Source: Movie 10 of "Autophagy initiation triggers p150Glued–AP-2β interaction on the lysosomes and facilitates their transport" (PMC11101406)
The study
In neurons and in non-neuronal cell lines, the authors ask whether and how mTORC1 inhibition and autophagy affect the association of the dynactin subunit p150Glued with the endocytic adaptor subunit AP-2β. One protein they test for a role is CLIP-170, which binds growing microtubule ends and brings p150Glued to them.

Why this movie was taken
It belongs to a control experiment on microtubules in living cultured Rat2 (rat fibroblast) cells. The cells were transfected with siRNA against rat CLIP-170 (label siCLIP-170); the siRNA does not target the related protein CLIP-115, which these cells also express. They also express EB3-GFP (green), which highlights dynamic microtubule plus ends. Single panel, one colour; the companion movie of the pair (Movies 9–10) is presumably the control siRNA. No clock is printed, and the frame interval for this movie is not given in the main text. The scale bar has no printed length (10 µm in the paper's other light-microscopy images of Rat2 cells).

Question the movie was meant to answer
How does EB3-GFP at microtubule plus ends behave over time in cells depleted of CLIP-170, for comparison with control cells?

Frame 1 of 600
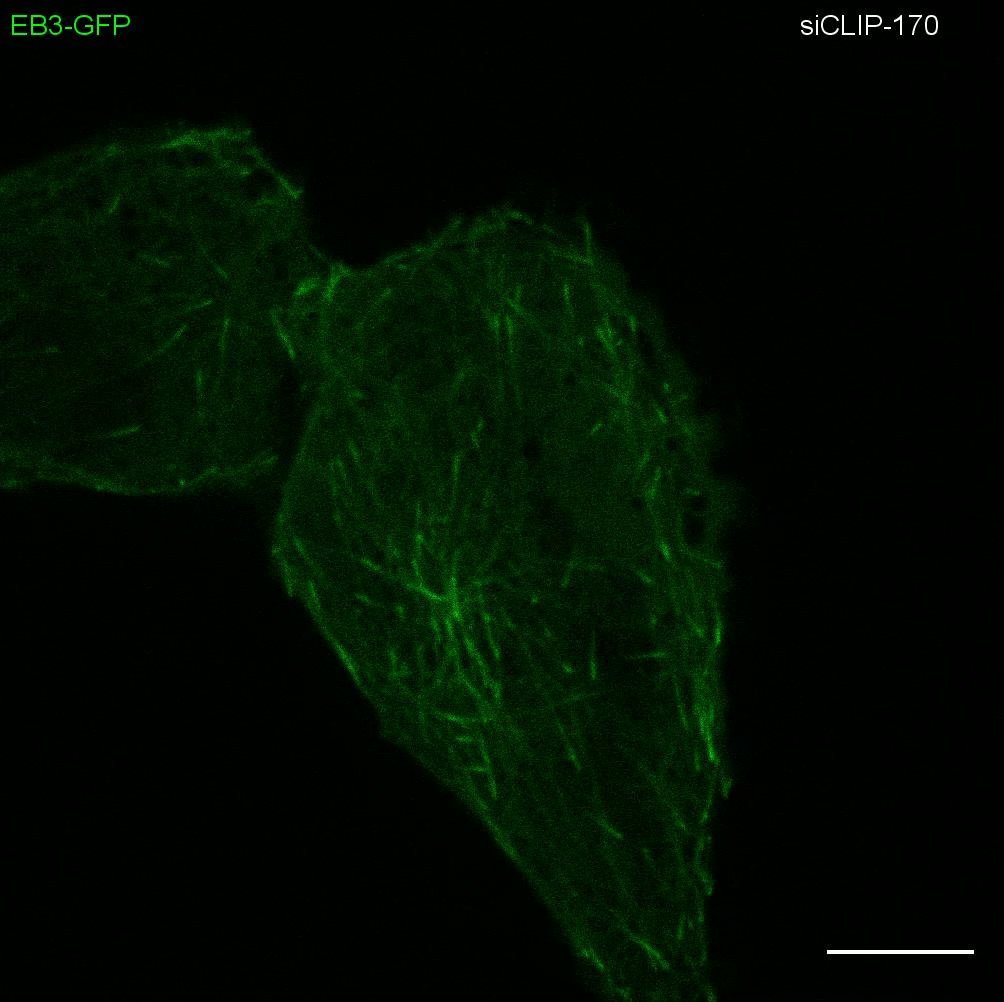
These two Rat2 fibroblasts still build EB3-decorated microtubule ends despite the siRNA against CLIP-170, whose knockdown the movie itself cannot show. In mammalian cells generally, EB3 binds the freshly polymerised, GTP-like lattice behind a growing plus end and drops off as that lattice matures, so each comet marks a microtubule that is growing, and its length reflects growth speed and lattice maturation. EB proteins also recruit CLIP-170, which in turn brings in p150Glued. Because CLIP-170 sits downstream, its loss should strip p150Glued from the tips more readily than EB3. It could still alter growth, since CLIPs promote rescue of shrinking microtubules, although CLIP-115 may compensate. The experiment tests whether plus-end dynamics survive.

In the fully visible cell, short EB3 streaks converge on a bright focus, probably the centrosome, and fan outward from it. Others lie along the cell margins and point into the tapered end, as expected where microtubules bend along the cortex. The neighbour has sparser but similar streaks. Fainter, longer filaments suggest some EB3 along the lattice, common with overexpression, over a diffuse soluble pool. The smoother, comet-poor area beside the focus is probably the nucleus. One frame cannot give growth direction, speed or lifetime.

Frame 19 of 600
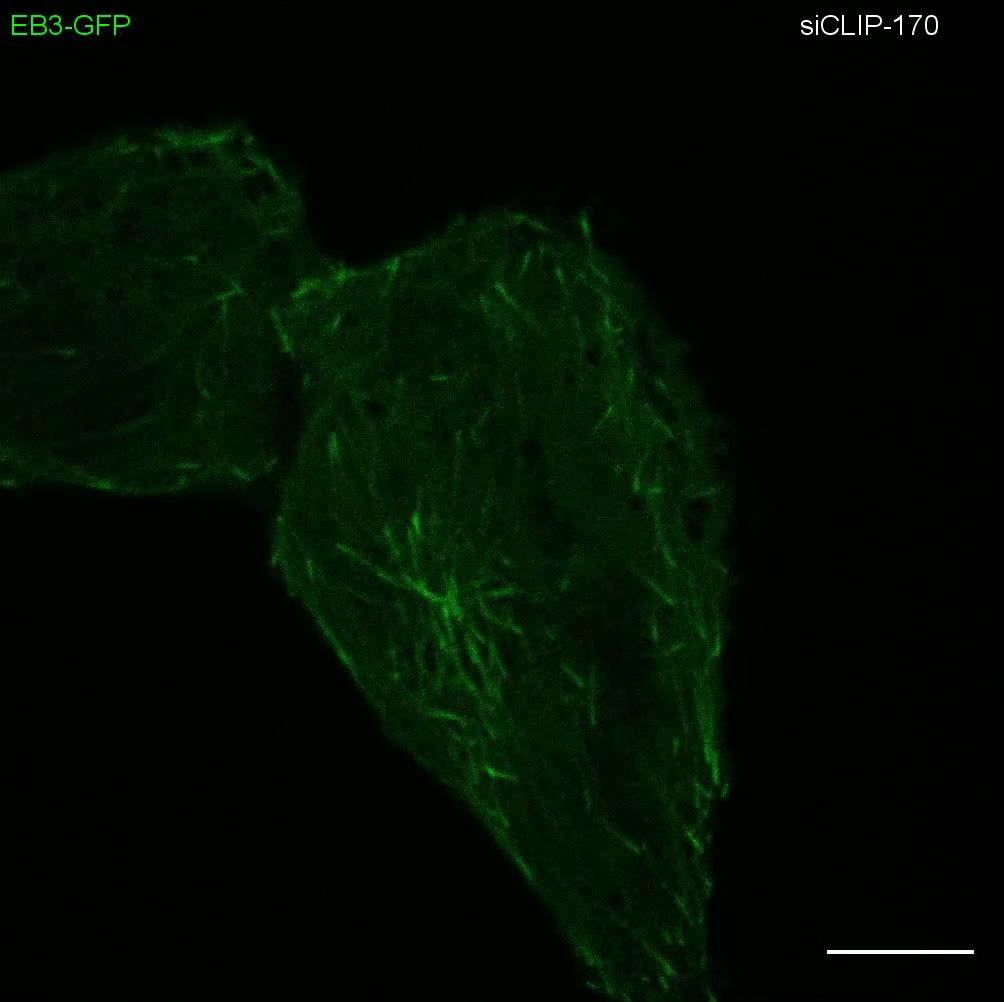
Microtubule plus ends keep growing in these siCLIP-170-treated cells, mostly outward from the probable centrosome, so EB3 is tracking polymerising tips rather than decorating a static array. One isolated comet between the focus and the far margin advances steadily along its own axis toward the tapered end, covering about 3 µm if the bar is 10 µm. Without a frame interval, this gives no speed.

The focus itself stays put while short streaks emerge and lengthen on its nuclear-facing side, and a longer arm extends the other way. This supports its identity as the main organising centre, probably nucleating new microtubules and letting others regrow. That arm stays lit back to the focus, so EB3 there probably binds some lattice, or several comets follow one another on bundled microtubules.

Several comets in the neighbour have gone, through catastrophe, pausing or leaving the focal plane. Ongoing growth fits CLIP-170 being dispensable for EB3 tip binding, but only the control movie can show whether its rate or persistence has changed.

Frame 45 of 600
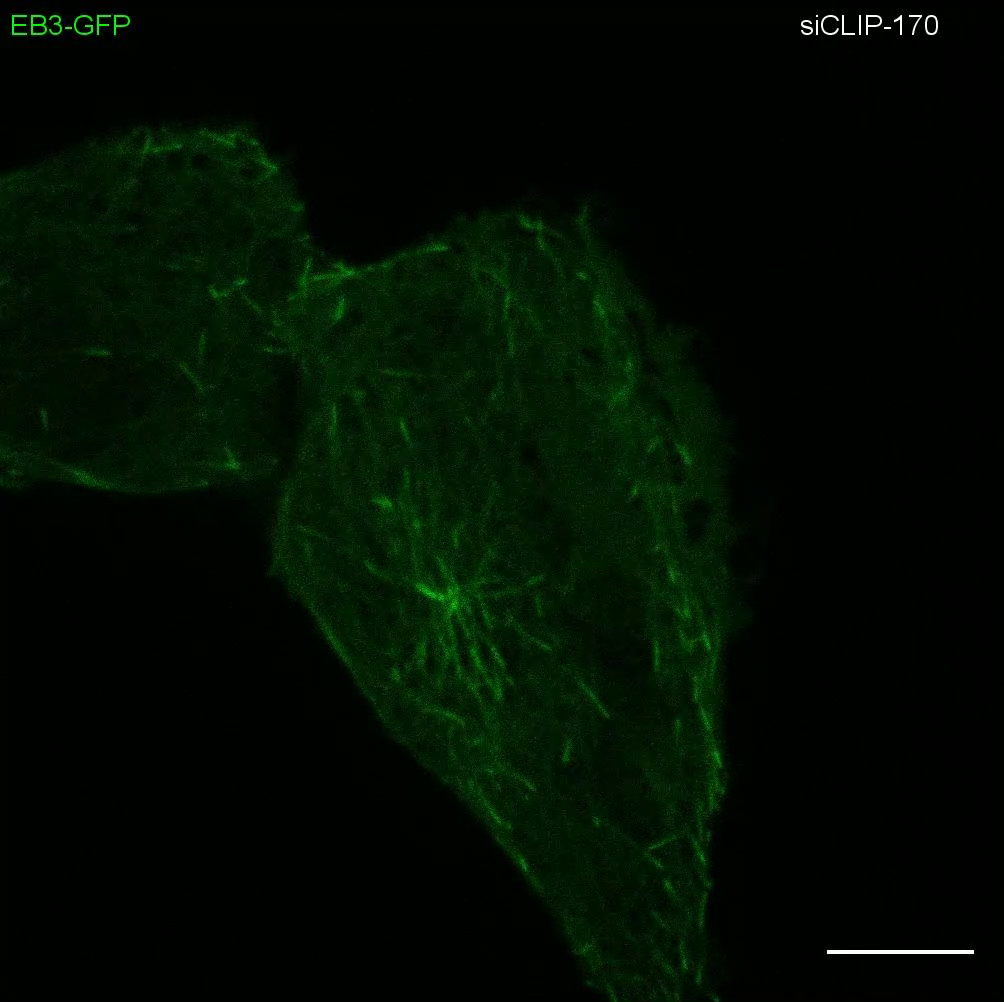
Microtubules keep growing steadily in these siCLIP-170 cells, and the aster renews itself in place. The long arm that stayed lit back to the probable centrosome now breaks up: its faint outer part reaches the nearby cell margin, a separate short streak follows behind, and a bright stub remains at the focus. This favours successive comets on closely aligned microtubules over stable EB3 binding along one lattice. On the opposite side, streaks from the focus extend about 2 µm outward, if the bar is 10 µm.

Growth is not confined to the aster. In the neighbour, an isolated comet advances about 2 µm toward the contact between the cells. In the main cell, another heads toward the neighbour-side margin, becoming longer and dimmer. Its EB3 cap may be changing, or the tip may be tilting out of focus.

Along the far margin, comets remain aligned with the edge, probably because the cortex or existing microtubules guide them. Tip tracking persists, but knockdown efficiency and subtler effects remain untested here.

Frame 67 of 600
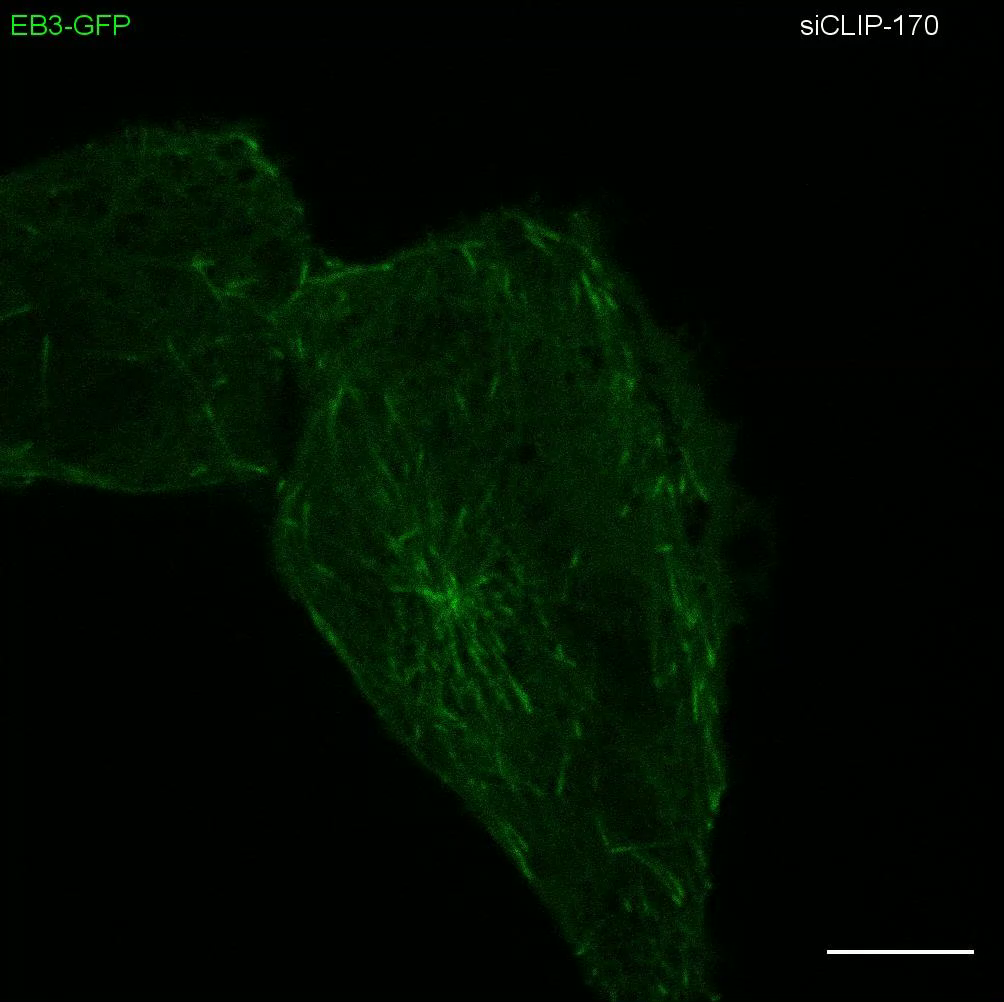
Microtubules near the cortex now change direction as they grow, showing that the cell edge guides EB3-bearing tips without necessarily ending their growth. In the neighbour, a track of EB3 streaks runs down to the lower margin, where the leading streak now lies along the edge and points to the cell contact. In the tapered part of the main cell, one tip extends inward from the far margin, about 2.5 µm if the bar is 10 µm, so not every plus end moves outward. A second, nearby streak curves toward the tapered end. The turned microtubules probably bend against cortex or follow existing ones.

The aster keeps renewing: its bright stub lengthens and dims as new short streaks fill the focus, and tips on the tapered side move farther out. An isolated comet in the neighbour also advances several micrometres, trailing a faint line that suggests weak lattice binding. EB3 tip tracking therefore continues, without visible decline, under siCLIP-170.

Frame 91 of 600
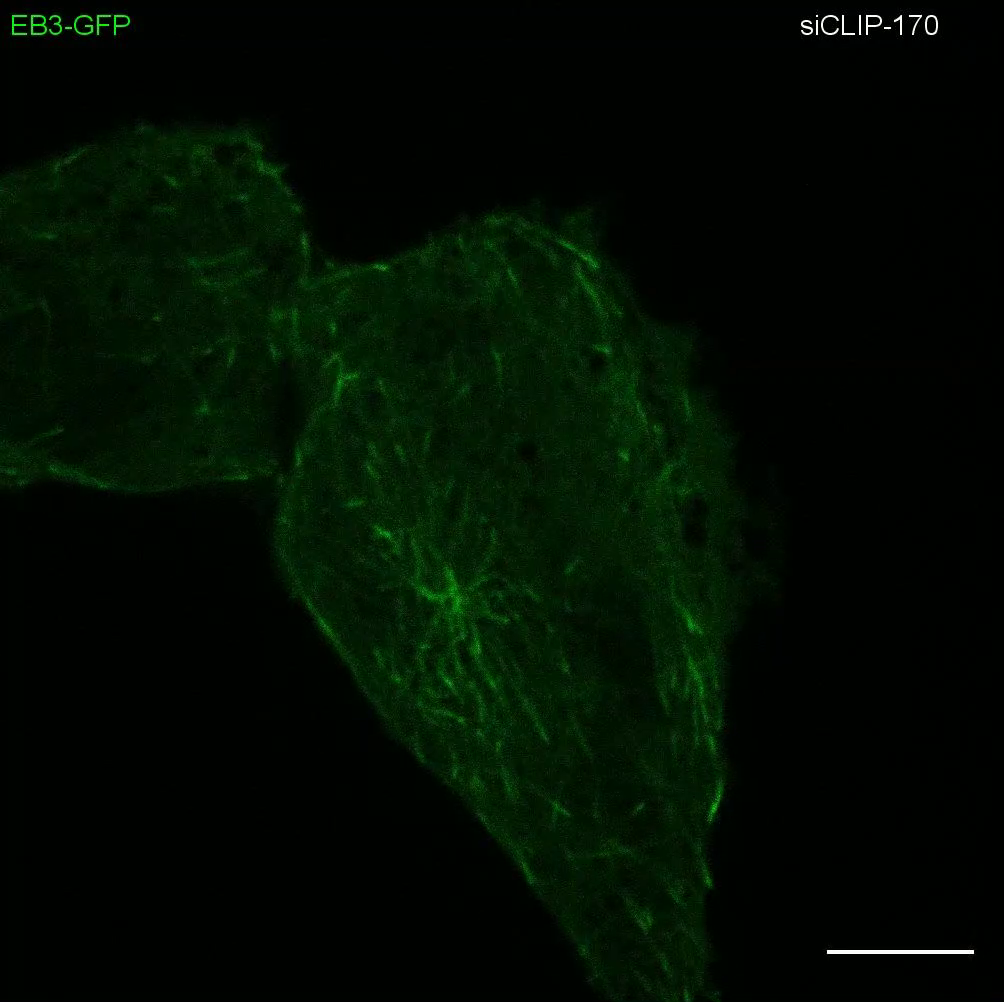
Microtubule plus ends are partly replaced in the siCLIP-170 cells while the array keeps its shape: some tips keep growing as others end and new ones appear. On the taper side of the aster, the longest EB3 streak holds together and its end moves about 2 µm farther out (if the bar is 10 µm). In the tapered part of the main cell, the inward-growing tip also gains about another 2 µm, but its EB3 dims to a faint line. Its cap is probably weakening, although a tip leaving focus would look similar. In the neighbour, the tip turned toward the cell contact nears the corner around mid-interval, then its EB3 fades there, and the streaks that led down to the lower margin are mostly gone. Fresh short comets appear in both areas.

The aster stays fixed, with a short curved arm at its focus. At the neighbour-side margin, EB3 streaks keep appearing at one converging spot, probably because microtubules share a path or are captured there by cortex.

EB3 still binds tips and growth still restarts, but rescue, CLIP-170's likely contribution, cannot be separated from new nucleation here.

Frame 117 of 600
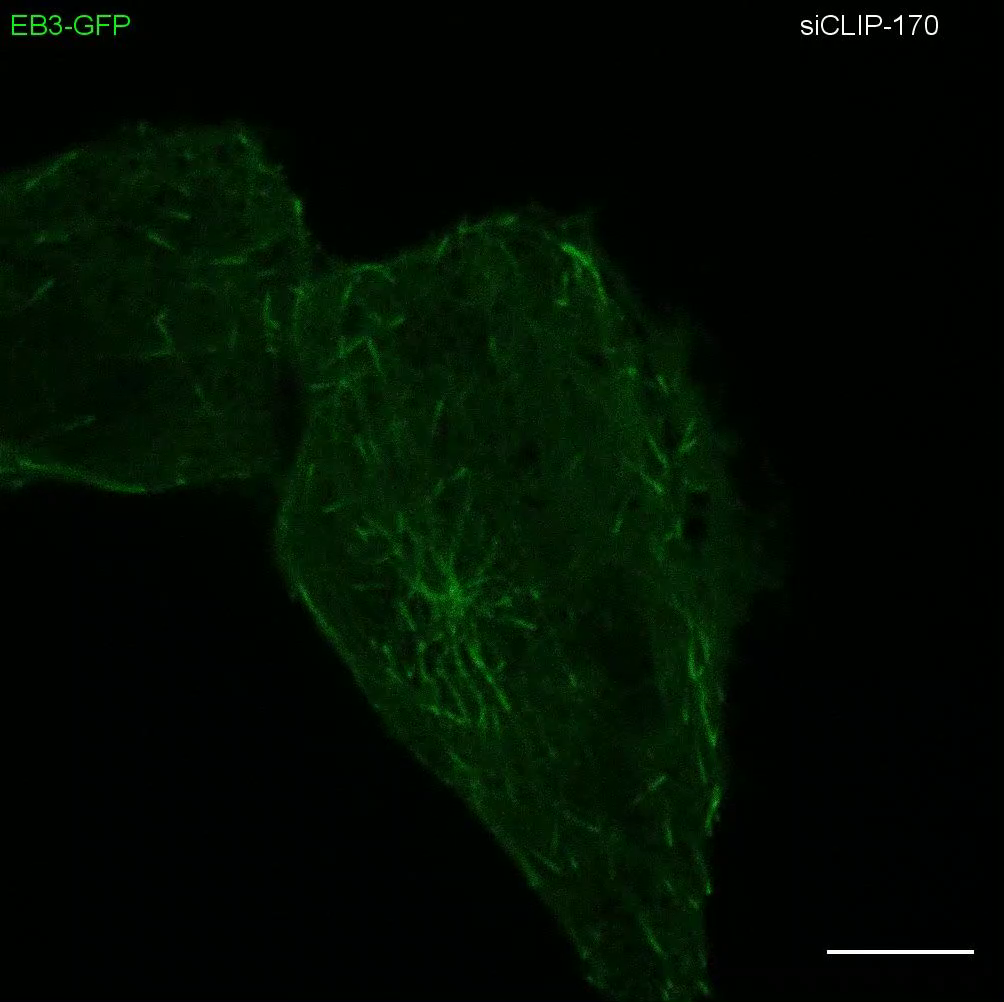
Individual microtubules grow persistently in these siCLIP-170 cells, each keeping its EB3 cap through the whole interval. Between the aster and the upper margin, one comet advances just over 2 µm away from the probable centrosome, if the bar is 10 µm. A second moves about as far toward the neighbour-side margin, and a third gains about 2.5 µm toward the far margin while its streak lengthens. In the taper, a short comet also covers about 2 µm. Similar advances in separate regions suggest that a shared tubulin pool and growth factors set the rate, more than local conditions.

Other tips still end or leave focus: the isolated comet beside the aster fades, and the long streaks toward the taper give way to shorter, wavy ones, probably newer tips on curved microtubules. Sustained growth here fits CLIP-170 being dispensable for keeping an EB3 cap, but residual CLIP-170 or CLIP-115 could also support it.

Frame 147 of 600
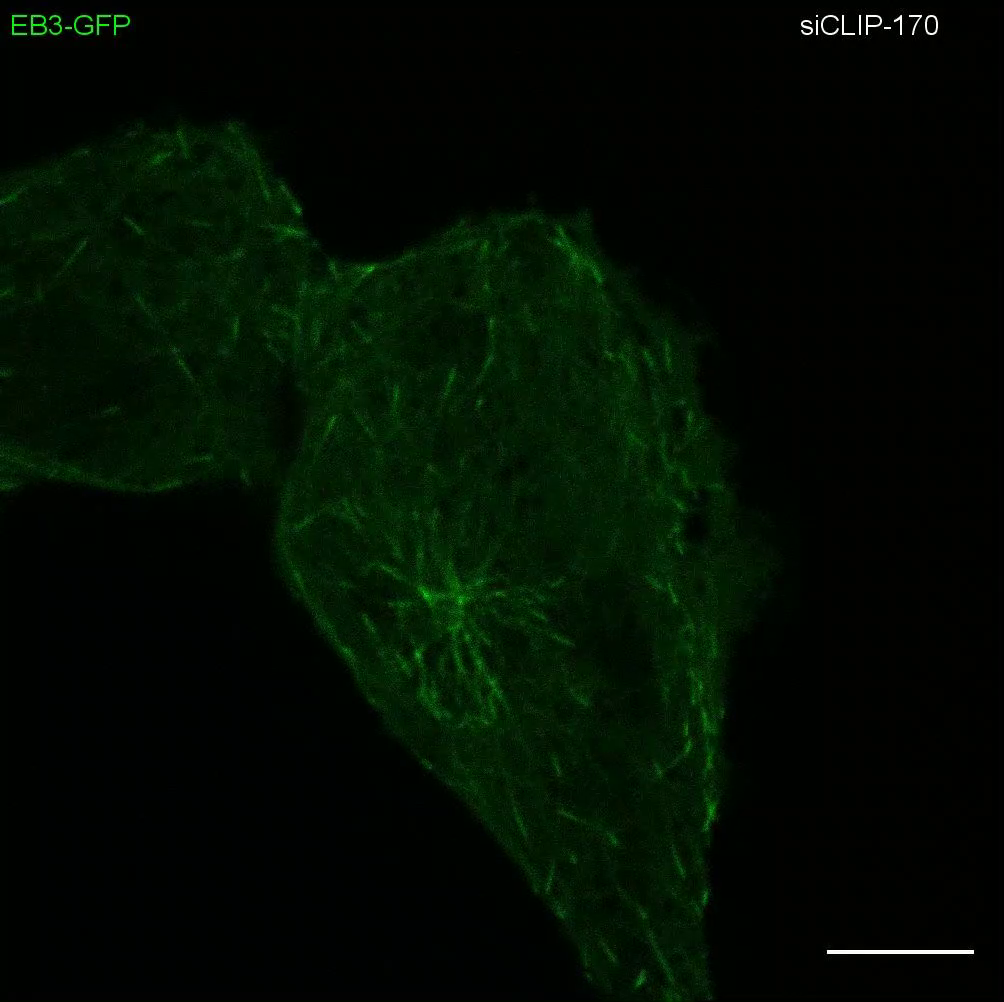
Growing microtubules keep a continuous EB3 cap in these siCLIP-170 cells even when growth briefly slows. The comet between the aster and the upper margin, the one followed in the last interval, advances about another 2 µm (if the bar is 10 µm), but not evenly. For about a dozen frames early in the interval its tip makes less than half its earlier headway per frame, then it speeds up again. Its EB3 does not dim during the slow phase, so the cap is not lost and this is a slowing rather than a catastrophe followed by rescue. Tubulin addition probably fluctuates, or the tip meets an obstacle. Another comet covers about 3 µm along the neighbour-side margin, and a tip leaving the aster extends into the comet-poor region, probably passing over or under the nucleus.

At the aster, EB3 now marks two bright spots about 2 µm apart, which hold their positions while comets move past. They could be separated centrosomes, or one centrosome beside a point where microtubules overlap; a centrosome marker would be needed to tell. Toward the taper, streaks now curve around a rounded region, probably bending around an organelle. Persistent growth does not exclude a change in rescue, which this track does not test.

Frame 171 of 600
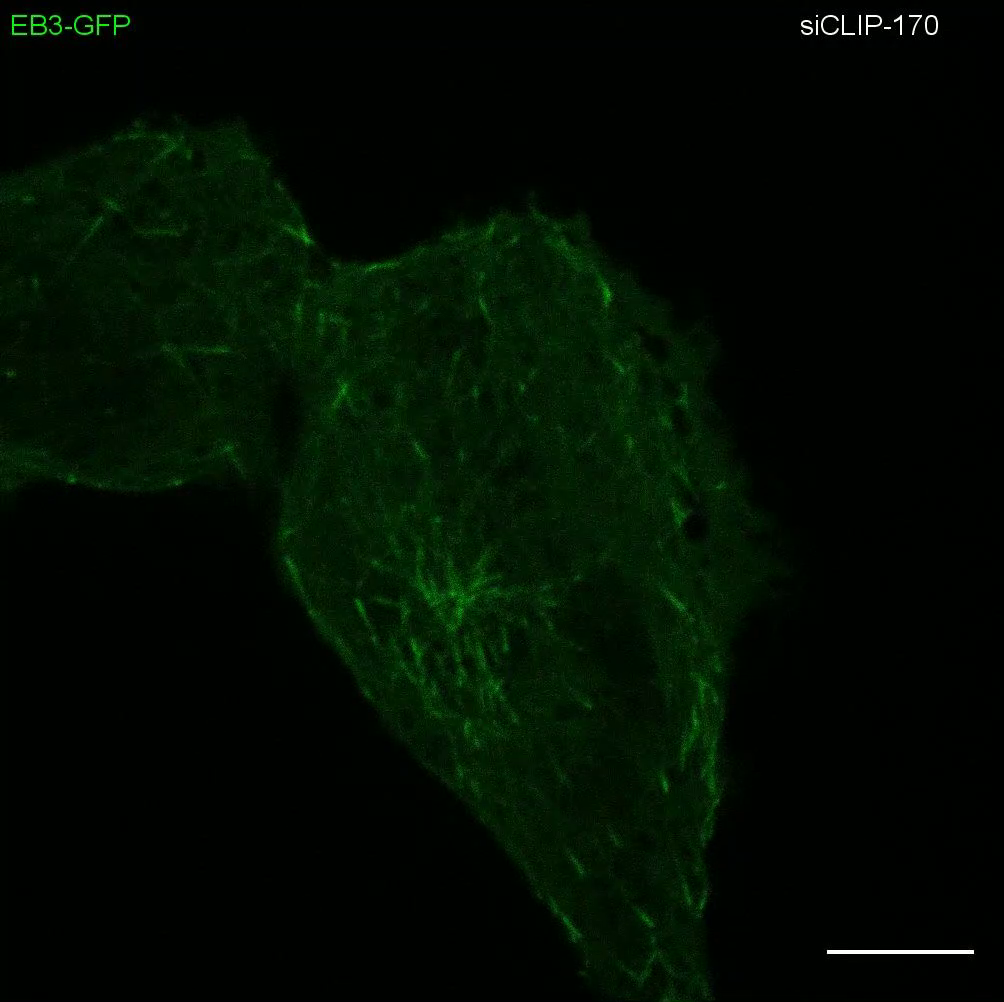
Microtubules in these siCLIP-170 cells now differ in fate: some keep extending while others slow or lose their EB3 cap. The comet followed toward the upper margin gains about another 1.5 µm (if the bar is 10 µm) while its EB3 falls to about half, which fits a weakening cap or a tip leaving focus. Near the neighbour-side margin, another tip advances early, then makes little headway once a second streak crosses it, perhaps because the two microtubules obstruct each other. Along the upper far margin, a tip follows the edge and brightens, so cortical contact has not ended its growth.

At the aster, the curved outline toward the taper breaks into straighter, separate streaks that spread farther out. This weakens my suggestion that an organelle was shaping it. The two bright spots dim and one broadens, but both hold their places and stay separate. Microtubule overlap and separated centrosomes therefore both remain possible. Tip binding continues, but individual stops cannot be ascribed to CLIP-170 loss without the control.

